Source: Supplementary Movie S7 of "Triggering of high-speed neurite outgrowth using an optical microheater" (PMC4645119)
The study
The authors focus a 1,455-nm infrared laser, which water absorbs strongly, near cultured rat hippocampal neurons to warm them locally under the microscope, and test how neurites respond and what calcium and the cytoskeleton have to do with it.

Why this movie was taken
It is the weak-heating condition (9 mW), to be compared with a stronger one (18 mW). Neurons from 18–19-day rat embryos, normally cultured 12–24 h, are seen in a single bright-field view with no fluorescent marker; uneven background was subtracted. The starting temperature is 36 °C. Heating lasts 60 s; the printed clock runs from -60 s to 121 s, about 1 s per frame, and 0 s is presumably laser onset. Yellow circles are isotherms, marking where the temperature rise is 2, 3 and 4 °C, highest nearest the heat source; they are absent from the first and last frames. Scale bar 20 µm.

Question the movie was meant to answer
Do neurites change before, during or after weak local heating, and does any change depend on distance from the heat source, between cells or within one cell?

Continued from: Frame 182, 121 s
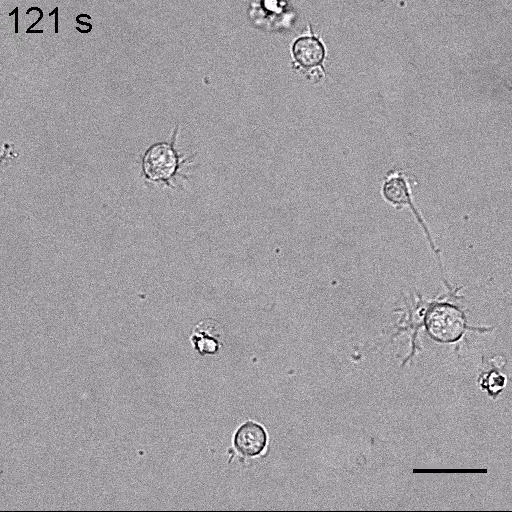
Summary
Young hippocampal neurons rebuild processes by balancing actin assembly at thin edges against retrograde flow and myosin pulling, while microtubules probably stabilise longer shafts. Only cell shape is visible here. From -60 to 0 s, unheated neurons already swung, folded, extended and lost filopodia within seconds, while somata and the bipolar neuron's roughly 27 µm process stayed in place.

During heating (about 1–60 s), no attached neuron collapsed. The largest, whose left branches lay nearest the 4 °C line, sent a thread across that line by about 19 s, lost it by about 30 s, then built a thick branch from about 39 s whose tip extended along the line. Its right-hand branch gained about 2 µm. The cooler upper-left neuron briefly showed about 1.5 times its pre-heating maximum of spikes at 24 s, and the bipolar neuron's tip forked by about 41 s. A loose neuron was carried in at 3–4 µm/s and lost from view near the heat source by 20 s, probably through convection.

After heating, the largest neuron kept its new branch, though the distal 7–8 µm paled by 118–121 s. Cooler neurons kept exchanging spikes throughout, and the lowest round neuron's protrusion travelled around its rim before, during and after heating.

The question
The movie answers this partly. Neurites change before, during and after heating, so motility itself is not a heat response. The best candidate for one lies within the largest neuron: its reach toward the heat grows by roughly 8 µm during heating, where nothing comparable appears in the unheated minute, while its right-hand branch gains about 2 µm and later gives most of it back. Fine processes were sharp before heating, so focus alone is a weak explanation. The passing cell or flow could have aligned the first thread, but the thick branch formed some 20 s after that cell had gone. In the paper's companion control, medium drawn past a neuron without heat brought little outgrowth, whereas heating the same neuron brought rapid outgrowth, on sides facing and not facing the heat. In its 18 mW movie, several neurons extended much longer processes and shortened them after heating. Weak heating therefore seems to give a smaller response of the same kind. In other work, infrared heating of PC12 cell nuclei by 3 °C for 30 min also promoted neurites, though over a day (PMC11082174). Between cells, no distance grading is clear: the spike burst was in a cooler cell, and the topmost neuron stayed quiet. One heated cell close to the source cannot settle it.

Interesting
1. The lowest round neuron sends its protrusion around its rim, from upper right (-60 s) through left and below (24 s) to upright (60 s) and left again (84 s), with little granule rotation. This suggests a travelling actin wave with a 90–110 s cycle; protrusions travelling around the perimeter are known in spreading cells (PMC3914813). Confidence is moderate, from under two circuits. Test it with long unheated movies of labelled actin, with and without Arp2/3 inhibition.

2. The loose neuron drifts outward until heating starts, then reverses within 1–2 s, as a second loose body at the upper edge also moves inward. Even weak heating therefore probably drives flow, which might align fine threads, although flow alone is unlikely to explain outgrowth. Track beads at several heights here, and reproduce this flow without heat on the same cell.

3. The bipolar neuron's tip divides beside its neighbour from about 41 s, looks hooked at 84 s and forked again at 121 s, perhaps a growth cone exploring contact. Confidence is low, because focus varies and the branches may belong to either cell. Label the two membranes differently and image in three dimensions.

